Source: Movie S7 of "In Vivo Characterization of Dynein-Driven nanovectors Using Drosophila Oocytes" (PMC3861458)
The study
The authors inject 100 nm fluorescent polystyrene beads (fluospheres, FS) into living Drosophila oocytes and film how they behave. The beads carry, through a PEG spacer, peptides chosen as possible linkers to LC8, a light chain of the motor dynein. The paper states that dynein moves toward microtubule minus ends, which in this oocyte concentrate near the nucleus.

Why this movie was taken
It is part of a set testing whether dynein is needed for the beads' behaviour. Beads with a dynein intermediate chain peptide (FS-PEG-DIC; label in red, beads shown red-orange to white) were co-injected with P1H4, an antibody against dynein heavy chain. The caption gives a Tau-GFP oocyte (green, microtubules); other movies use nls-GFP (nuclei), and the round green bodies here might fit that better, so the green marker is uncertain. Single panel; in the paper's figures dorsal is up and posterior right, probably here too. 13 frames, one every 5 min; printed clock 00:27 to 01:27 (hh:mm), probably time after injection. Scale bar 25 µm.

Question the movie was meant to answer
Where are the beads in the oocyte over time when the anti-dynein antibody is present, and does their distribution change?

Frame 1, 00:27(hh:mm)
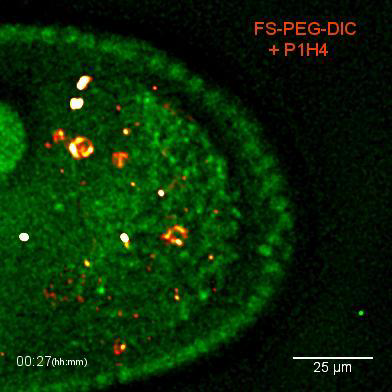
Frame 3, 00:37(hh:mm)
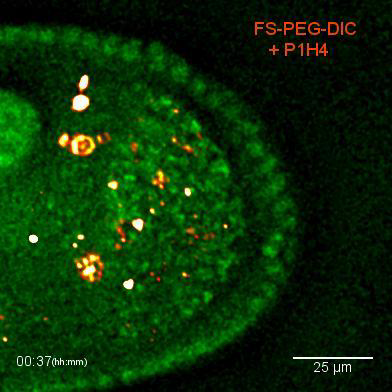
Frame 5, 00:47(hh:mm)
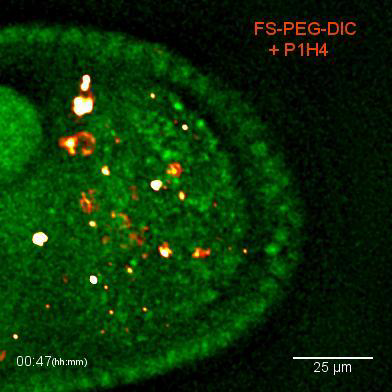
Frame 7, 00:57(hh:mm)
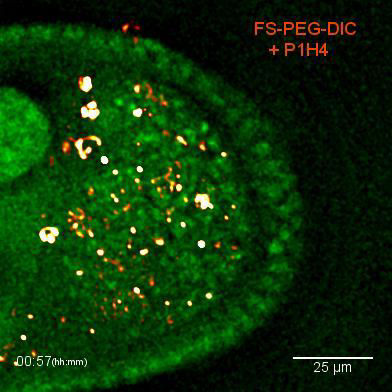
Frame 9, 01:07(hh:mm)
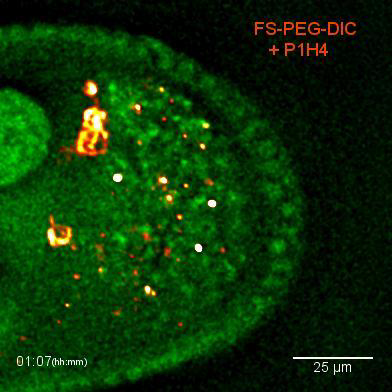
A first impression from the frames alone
The mid-anterior bead body advances with the nurse cell nucleus, then breaks away. Seen, by-eye estimates: from 00:27 to 00:57 this body moves posteriorly in small, even steps, about 8 µm in total. The visible edge of the nurse cell nucleus advances by about the same amount. The anterodorsal bead column and the egg chamber outline move only about 1-3 µm. Posterior beads are reshuffled so much that few can be matched. The body sits in smooth cytoplasm without the granules typical of the ooplasm. Between 01:07 and 01:12 a similar ring appears about 7-8 µm farther posterior and dorsal, well beyond the nucleus's step. Inference: the body may lie in nurse cell cytoplasm or at the nurse cell-oocyte boundary, carried by real posterior displacement there. This would make the nucleus's advance less likely to be only a section artefact. The jump could be release into ooplasmic flow, or even passage through a ring canal. No membrane or canal is visible, so the compartment is unproven. If the body is in a nurse cell, it should not be counted in the oocyte bead distribution.

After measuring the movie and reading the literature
Bead clump beside nurse nucleus drifts backward
In one fly egg chamber, one clump of injected beads and the edge of a neighbouring nurse cell nucleus both shift backward by about 7-8 µm in 30 minutes, but the nucleus then pauses while the clump goes on, the imaged plane changes throughout, and nothing shows which cell holds the clump.

The tests that would settle this, a membrane or ring canal marker, z-stacks and faster frames, cannot be run on this movie. Everything below concerns one clump and one nurse nucleus in one egg chamber.

The oocyte grows on material from nurse cells, so a clump that moved with nurse cell contents and then entered the oocyte would be cargo crossing a cell boundary, and should not be scored as oocyte distribution. The movie does not get that far.

Part of the observation holds. The clump moves posteriorly in near-even steps at constant height, 7.8 µm in 30 min and 11.1 µm by 01:07. The nurse nucleus edge advances 7.55 µm in the first 30 min. The references also move: posterior tip 3.3 µm, bead column 2.5 µm, leaving about 4-5 µm shared. The steps do not match frame by frame (r = 0.22), and the two part ten minutes earlier than claimed: from 00:57 to 01:07 the clump gains 3.3 µm and the nucleus none. A second compact bead has a similar posterior displacement in frames 6-9, though it also moves ventrally. The final jump is about 7.8 µm, but identity across the gap is inferred and the whole image changes at that step.

The imaged plane does not stay the same. The oocyte nucleus and a second nurse nucleus appear gradually, the outline expands, and the clump opens from a spot into a ring. Whole-image defocus is not enough, since the second bead stays compact. Co-movement therefore does not argue against a section artefact, as the first reader hoped.

Nuclear displacement is not peculiar to the antibody: in S2, one of four controls, a nurse nucleus edge advances about 6.5 µm and later falls back; in S1 one retreats. Section change is not excluded in S2 either.

Which cell holds the clump is open. Early on it sits about 18 µm anterior of the dorsal bead column in smooth cytoplasm, favouring the nurse side. But the oocyte margin bulges 6-7 µm anteriorly in S4, so its last positions fit the oocyte.

The paper says only that P1H4 prevents localization; Fig 3c shows no such ring and labels the strain NLS-GFP, against the caption's Tau-GFP. Nurse-to-oocyte flow of inert particles is published, with canal markers and a dynein requirement. I commit, at about 50%, to slow real displacement of this bead mass near the boundary, mixed with a changing section. Seen: displacement, decoupling, section change. Untested: compartment, continuity, cause. Unsupported: ring canal passage.

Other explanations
1) Section change and drift alone (tilt slicing a slanted bead mass), about 28%. For; simultaneous changes at frame 10. Against: 3.3 µm of body motion with nucleus and tip still in frames 7-9; y constant over 9 frames.
2) Body inside an anterior bulge of the oocyte throughout, moved by slow anterior ooplasm, about 17%. For: beads were meant for the oocyte; S4 bulge; smooth ooplasm in later S2 frames. Against: 18 µm anterior of the column at first exceeds the S4 bulge.
3) Passage through a ring canal in frames 9-10, about 5%. For: published flow, about 0.14 µm/s, is fast enough. Against: no canal marker; the ring is already several µm across and reappears larger; the whole image changes.
4) P1H4 causes the nuclear advance: not supported. In S2 without P1H4 a nurse nucleus edge goes from 4 to 22 px, about 6.5 µm, dorsal outline shift <1 px. Limit: 1 of 4 control movies, the S2 edge then falls back to about 14-18 px, and other nuclei enter the S2 view, so a section change is possible there too.

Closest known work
Nearest: PMC8896832 (opened by passages). Dynein-driven microtubule gliding carries bulk cytoplasm, even inert particles, from nurse cells through ring canals into the oocyte, about 140 nm/s in stage 9 canals, lost on dynein knockdown. Same: particle motion toward the oocyte. Different: canal markers and fast imaging there; here about 5 nm/s, compartment unproven, anti-dynein antibody present. Left as new: only one unmarked clump's slow drift in one P1H4 oocyte.
PMC12915960 (opened by passages): actin cables keep nurse nuclei from ring canals; nuclei can block canals when cables are lost. Same: nurse nuclei change position. Different: mutants, no beads.
PMC3861458 (source, opened): does not describe the event.
PMC6403103 (abstract only): cytoophidia pass from nurse cells to oocyte via ring canals.

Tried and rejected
Phase correlation of follicle cell patches: repeating nuclei give aliased jumps of about 8 px in S2 and at frames 10-11 of S7; outline thresholds were used instead. First nucleus segmentation leaked in frame 9 and split late frames; replaced by the half-level edge. Nucleus circle fits are unstable because the image border cuts it (radius 32-47 px), so translation and section growth cannot be separated. Rings in S1 and S5: S1 frames 15-20 show a ring or square of inert beads, so ring shape is not specific to P1H4; S5 crops showed none convincingly. Defocus-ring search gave only general optics, not used as proof.

